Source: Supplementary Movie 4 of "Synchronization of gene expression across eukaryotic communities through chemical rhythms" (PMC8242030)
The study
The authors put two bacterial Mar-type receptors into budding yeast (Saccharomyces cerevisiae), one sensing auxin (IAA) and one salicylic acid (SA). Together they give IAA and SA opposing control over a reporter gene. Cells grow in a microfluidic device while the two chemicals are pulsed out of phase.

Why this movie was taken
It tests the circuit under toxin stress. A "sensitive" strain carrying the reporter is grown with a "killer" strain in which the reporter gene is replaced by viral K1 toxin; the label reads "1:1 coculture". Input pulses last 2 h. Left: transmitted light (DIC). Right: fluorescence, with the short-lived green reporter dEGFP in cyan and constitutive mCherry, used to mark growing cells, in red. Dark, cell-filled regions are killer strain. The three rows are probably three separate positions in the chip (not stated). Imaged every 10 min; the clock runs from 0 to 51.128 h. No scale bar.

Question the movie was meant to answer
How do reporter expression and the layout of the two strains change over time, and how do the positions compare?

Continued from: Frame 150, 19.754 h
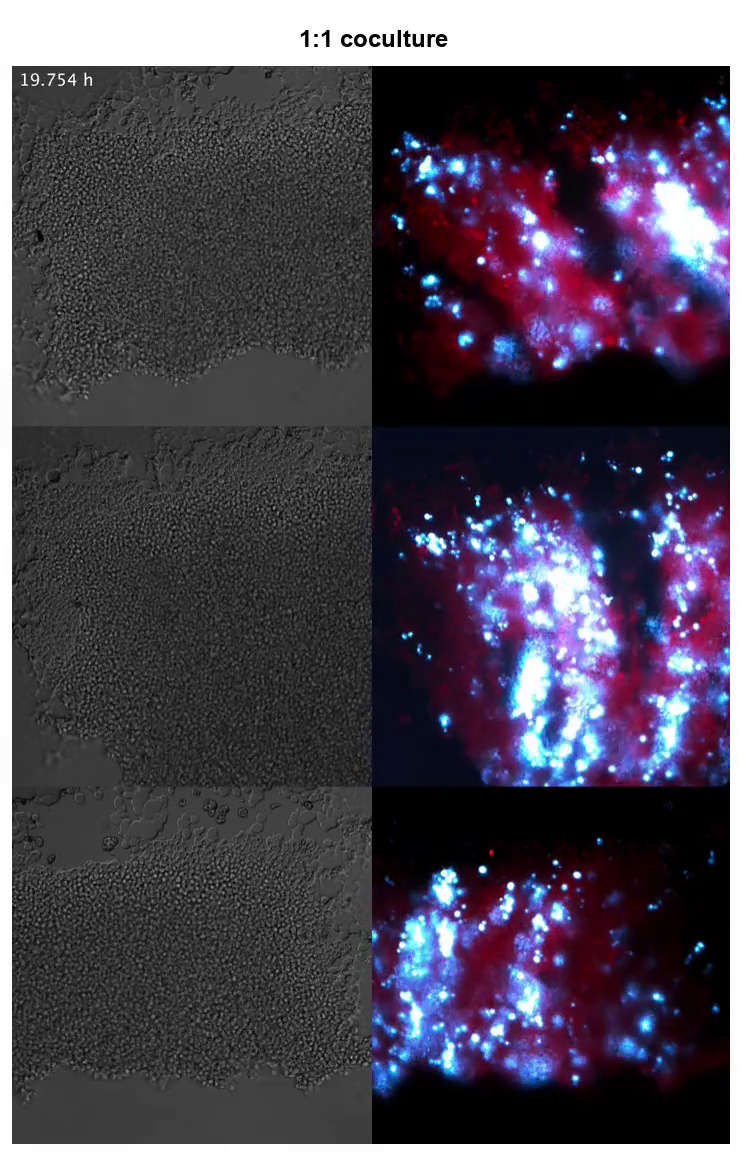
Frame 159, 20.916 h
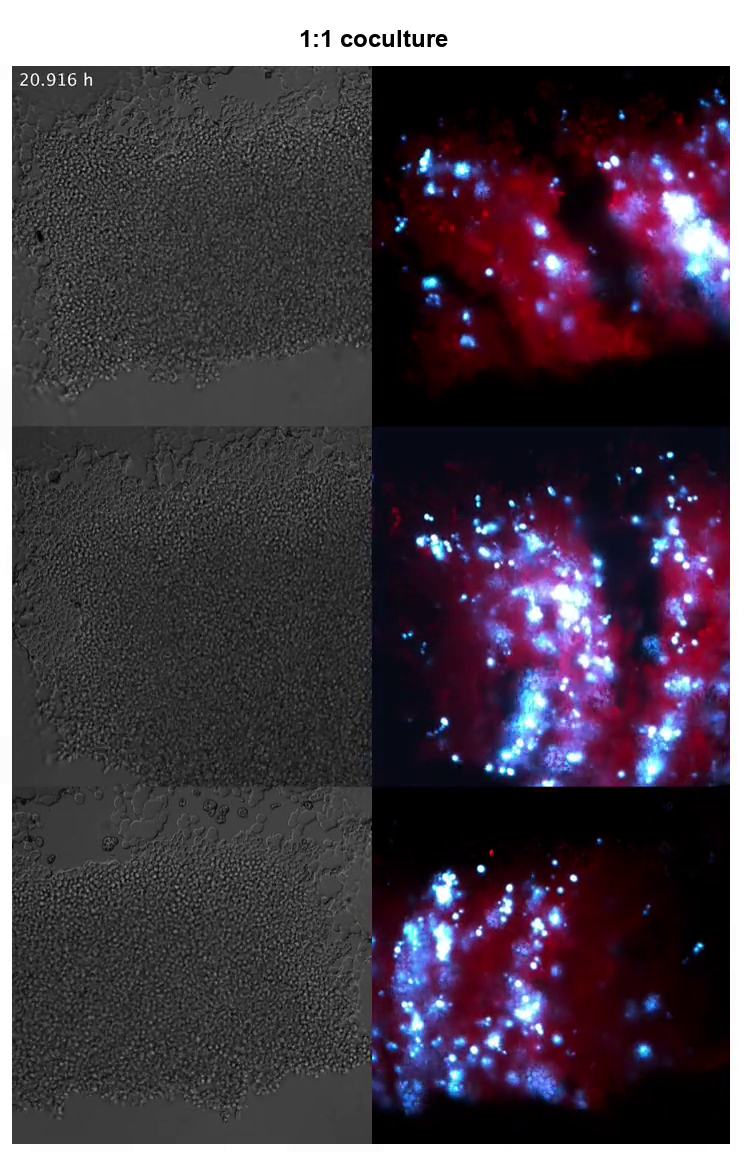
The sensitive cells are now deep in their fourth off phase. dEGFP keeps falling in all three colonies, with no rebound by 20.9 h. That is already about 5.4 h after the last trough, the full length of the previous trough-to-trough interval, and the top and bottom colonies are still well above their last minima, so this cycle is running long. In the top colony, growth refills the bitten front by about 20.1 h; the dEGFP-positive cells near it then fade or leave, while mCherry persists up to the edge. The promoter has therefore gone quiet in cells that still carry the growth marker, which argues against death as the main cause.

In the middle colony, growth carries the lower end of a bright streak into the reopened corner. Its cells fan out by 20.6 h, streaking during the exposure as they detach, and most are gone by 20.9 h, probably stripped by flow. The remaining streak dims until individual cells resolve. The bottom colony's compact clusters again retain dEGFP longest, while its far flank fades.

The middle colony's dark wedge holds its width against the mCherry border, so its apparent sharpening earlier was probably largely reporter decline rather than killer expansion.

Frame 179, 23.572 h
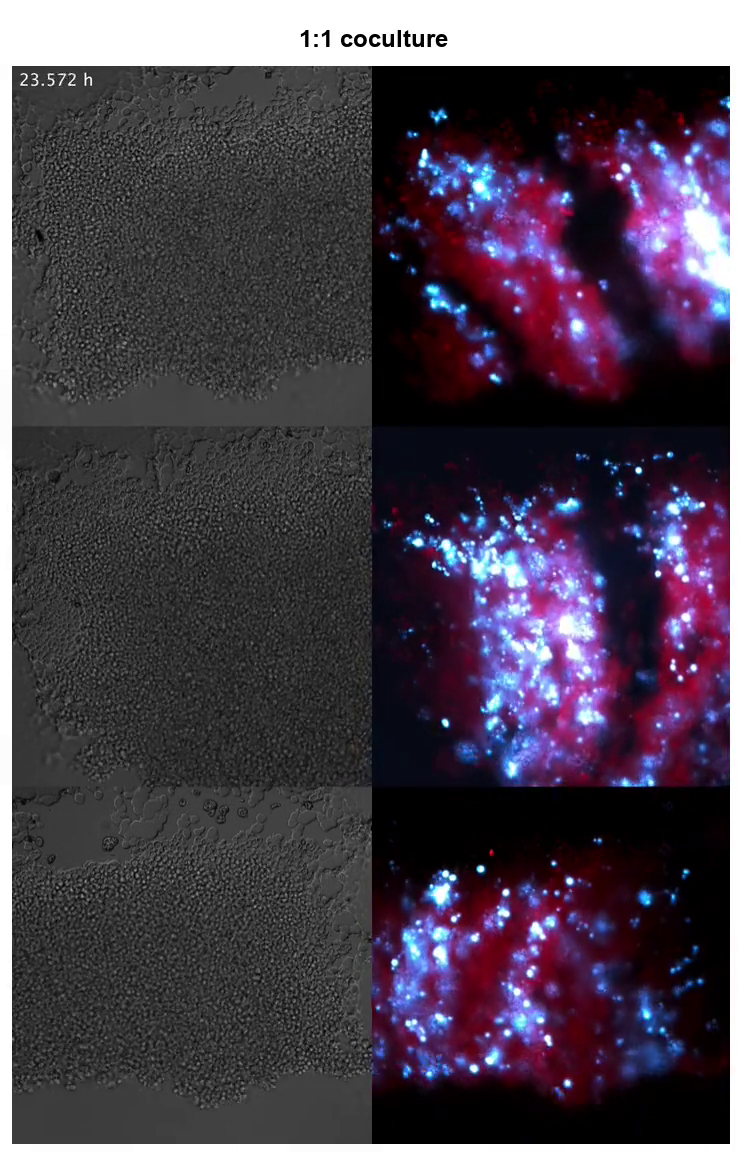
The circuit completes its fourth off phase and re-enters an on phase. dEGFP bottoms out near 21.9-22.4 h, begins to rebound by 22.6 h and climbs steeply through 23.6 h in all three colonies. The trough comes about 6.5 h after the last, the longest interval so far. Because the colonies stay in step, a change in the spacing or length of the input pulses is more likely than local K1 damage. In the middle colony the lower streak dims and drifts toward the edge, while mCherry-lit cells farther back turn on.

The killer-candidate lanes now change independently of reporter decline. The top colony's two lanes extend to the front, cutting between mCherry-bearing domains, and the middle colony's wedge lengthens as the cluster at its tip moves forward. Killer growth and shared outflow probably explain this; K1 inhibition of bordering cells could contribute but is not visible.

The bottom colony sheds dEGFP-positive cells near 22.2 h, yet its far flank relights.

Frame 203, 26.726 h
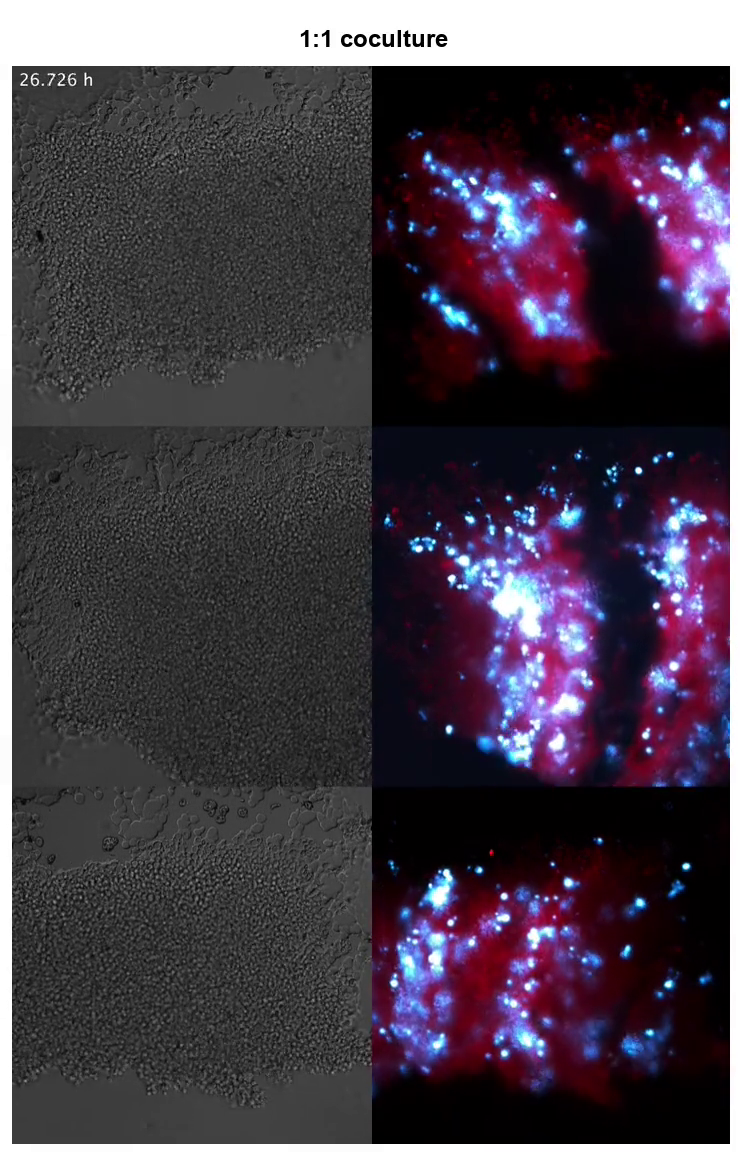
The sensitive cells complete their fifth on phase and turn off again. In all three colonies dEGFP climbs to a peak near 25.2 h, then declines through 26.7 h. This peak comes about 6.6 h after the last. Both halves of the cycle have stretched: the preceding fall and this rise each took about 3.3 h, against about 2.5 h in the second cycle. A matched lengthening in all colonies favours longer input phases over K1 damage, which should not retime every colony alike.

The top colony's central lane, probably killer, becomes darker and wider toward the front. This starts while neighbours are still gaining dEGFP, and mCherry is missing too, so reporter decline cannot explain it. Killer growth and washout of sensitive cells are likely; K1 inhibition remains possible. The middle colony's wedge also lengthens toward the edge.

Flow strips the top front by 24.6 h, yet mCherry-bearing cells push out beside the lane by 26.7 h, so sensitive cells still grow there. The bottom colony's far-flank dEGFP-positive cells spread to the edge by 25.2 h, then mostly leave or fade.

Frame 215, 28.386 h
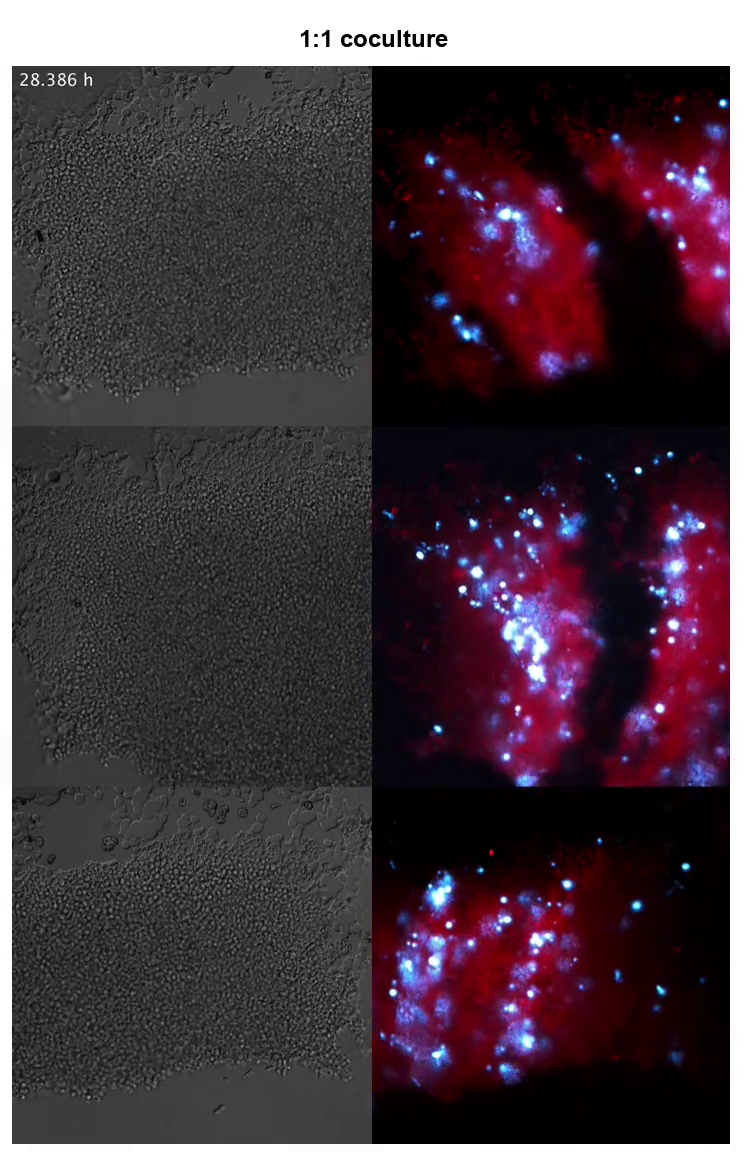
The sensitive cells are nearing the bottom of their fifth off phase. dEGFP falls steadily in all three colonies with no rebound by 28.4 h, about 3.2 h after the peak, much like the previous decline. The top colony turns almost wholly mCherry-dominated, so most cells there persist with a quiet promoter. The middle colony's core shrinks to a compact group, while scattered round cells behind it keep their dEGFP and barely move, again suggesting little growth dilution.

In the top colony, the central lane stays broad and now cuts farther back, a change that reporter turnover cannot explain because mCherry is missing there too. Killer growth with washout of sensitive cells is likely; K1 inhibition could help but remains unseen. The pocket outside the curved lane dims as its dEGFP fades but loses only about a tenth of its mCherry-channel signal, so its sensitive cells are quiet rather than replaced.

Growth refills the middle colony's corner while its lower bright groups drift out. The bottom colony sheds a front bulge by 27.9 h, and its far-flank cluster disappears, probably through both outflow and fading.

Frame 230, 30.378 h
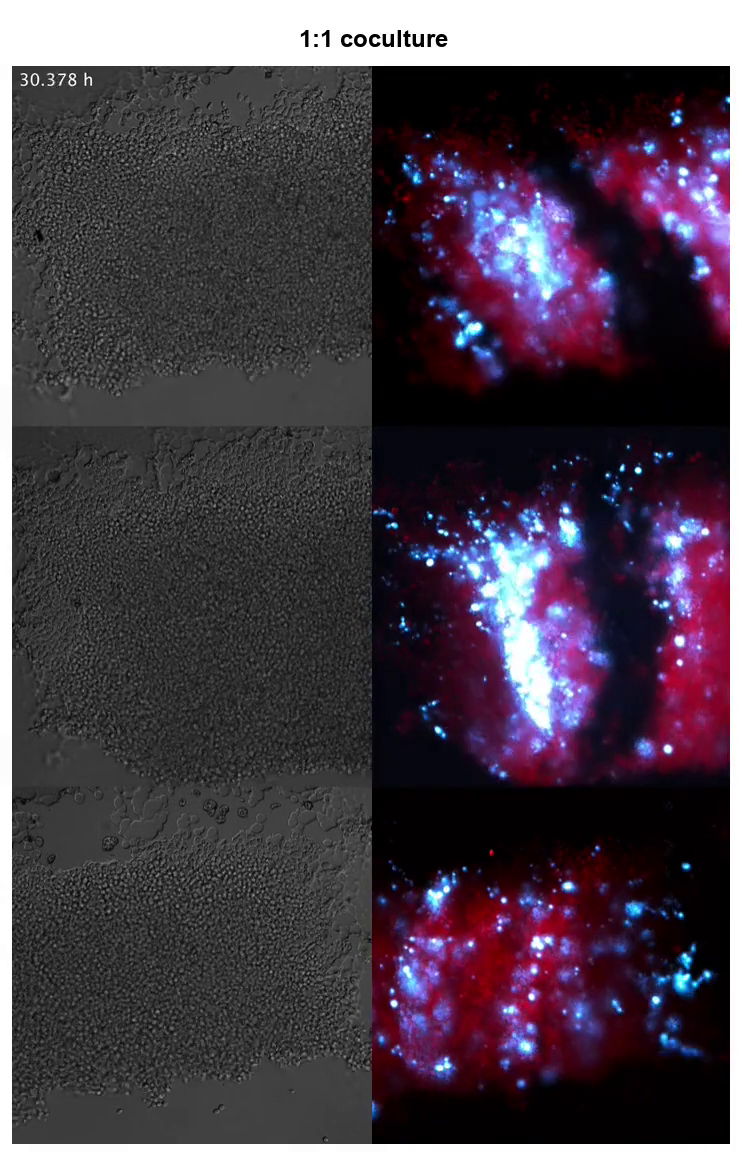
The circuit enters its sixth on phase. Sensitive cells bottom out around 28.6-29.0 h, rekindle dEGFP by 29.4 h and climb through 30.4 h in all three colonies. This trough comes about 6.7 h after the last, so the longer cycle persists, probably because the input changed. In the middle colony, cells behind the compact core light up and join it as one saturated streak, whereas the mCherry-rich domain across the wedge gains little. In the bottom colony the far flank relights to its edge, but older near-side clusters dim or disperse, so response depends on local cell state or lineage.

The middle wedge and top central lane stay dark as neighbours switch on, supporting killer occupancy. Outside the top colony's curved lane the pocket brightens again in both channels, so sensitive cells persisted there.

The largest mechanical loss so far hits the middle colony: between 28.5 and 28.7 h the whole visible front breaks away at once, across sensitive domains and the dark wedge alike, and growth refills most of the gap by about 30.5 h. Flow or a burst of packed cells, rather than selective killing, fits so sudden a loss from both kinds of region.

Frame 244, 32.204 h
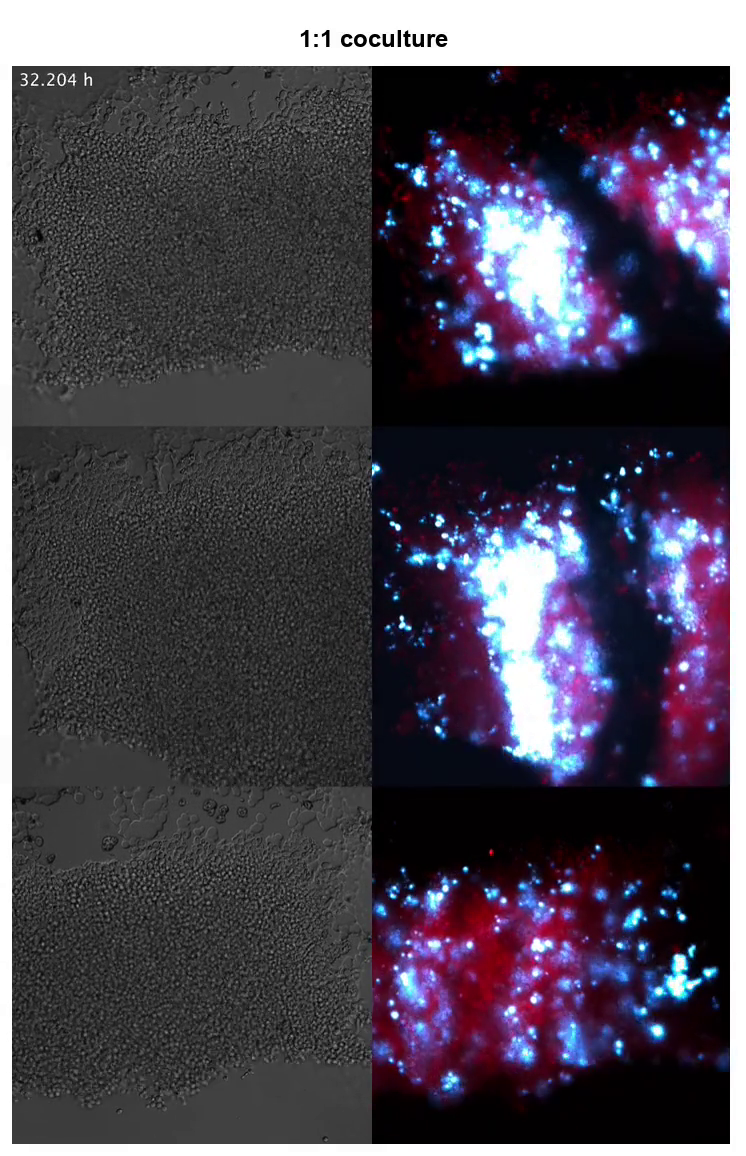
The sensitive cells carry their sixth on phase to a peak in all three colonies, with no downturn by 32.2 h. That is 7 h after the last peak, so the cycle has lengthened again beyond the recent 6.6 h spacing. The top colony's main domain reaches its brightest point so far: dEGFP accumulates until the core becomes a saturated block, and mCherry-dominated cells down to the front also switch on. The domain across the lane responds less than in the two previous peaks. Cells of the main domain therefore still respond strongly after 30 h beside killers. The middle colony's mCherry-rich domain across the wedge now gains dEGFP patches, so what I read as a weak response was partly a delay. The bottom colony brightens more modestly.

The central lane and wedge stay largely dark, though a faint dEGFP spot appears inside the top lane, perhaps a few sensitive cells among killers.

The top front recedes at the lane by 31.0 h and beside the sensitive domain by 31.9 h, so both strains probably lose cells to flow. The middle corner refills loosely, then empties by 32.2 h. None of this shows selective killing.

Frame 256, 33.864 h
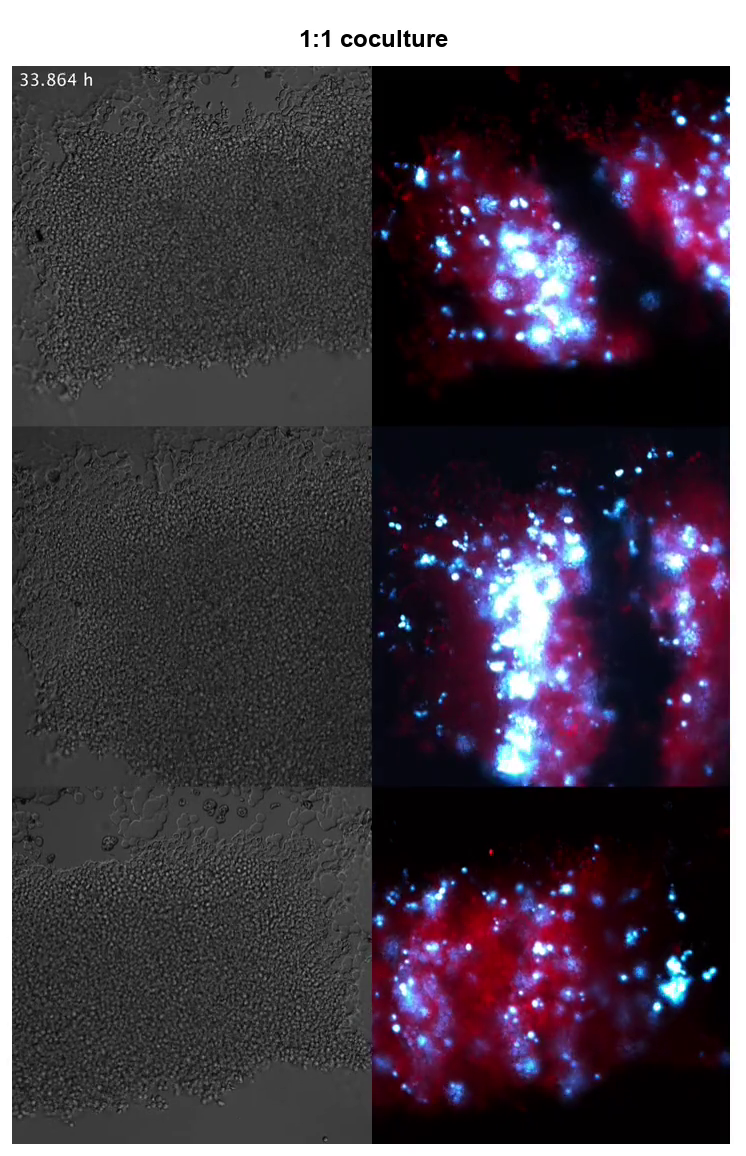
The sensitive cells enter their sixth off phase. dEGFP is at or near its peak at 32.2 h and falls steadily through 33.9 h in all three colonies. That peak comes about 7 h after the last, again in step across positions, so the input schedule is still the likeliest cause. The top colony's saturated core breaks into separate clusters, while mCherry-bearing cells around it persist with quieter promoters. The middle streak fragments, and its mCherry-rich neighbour loses most of its patches. In the bottom colony diffuse signal fades, but a compact far-flank cluster stays bright and nearly in place.

The faint dEGFP spot in the top colony's lane survives and drifts steadily toward the front. It acts as a tracer, showing that this probable killer lane flows outward, presumably driven by growth behind it. The lane and wedge barely change width. Bright cells at the top front drift outward and are mostly gone by 33.9 h, through outflow, fading or both, so K1 killing remains unproven.

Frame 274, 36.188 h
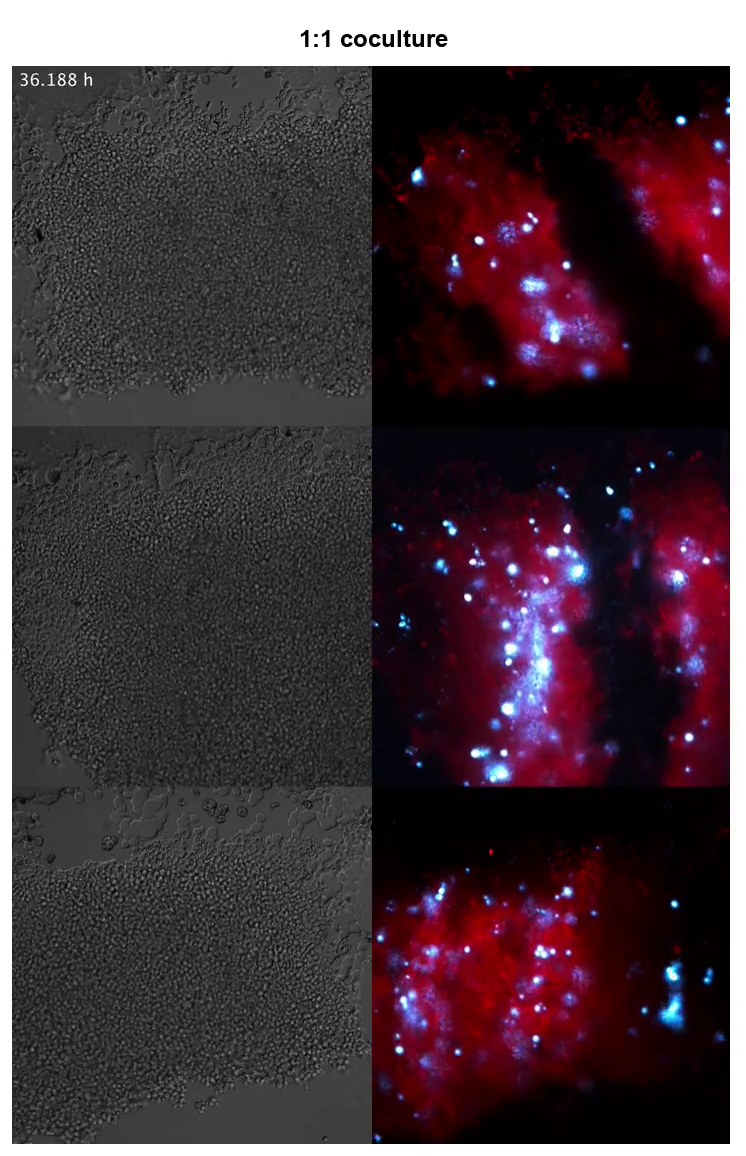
The sensitive cells extend their sixth off phase. dEGFP keeps falling in all three colonies with no rebound by 36.2 h, about 4 h after its peak and at least 7.2 h after the last trough, so this cycle is the longest yet. The colonies still fall together, which again favours the input schedule over K1 damage, though the pulses are not visible. In the top colony, nearly all cells become mCherry-dominated, and the middle colony's saturated streak thins to a diffuse band with scattered bright round cells. Many of those cells hardly move and hold dEGFP throughout, probably because they divide slowly or turn over the reporter poorly.

Outflow removes some signal too: bright groups leave the middle colony's lower edge by 35.0 h, and front groups leave the top and bottom colonies by 35.4 h. The spot in the top lane dims as it nears the front, as sensitive cells in an off phase would. Lane and wedge hold roughly their width, with no sign of selective killing.

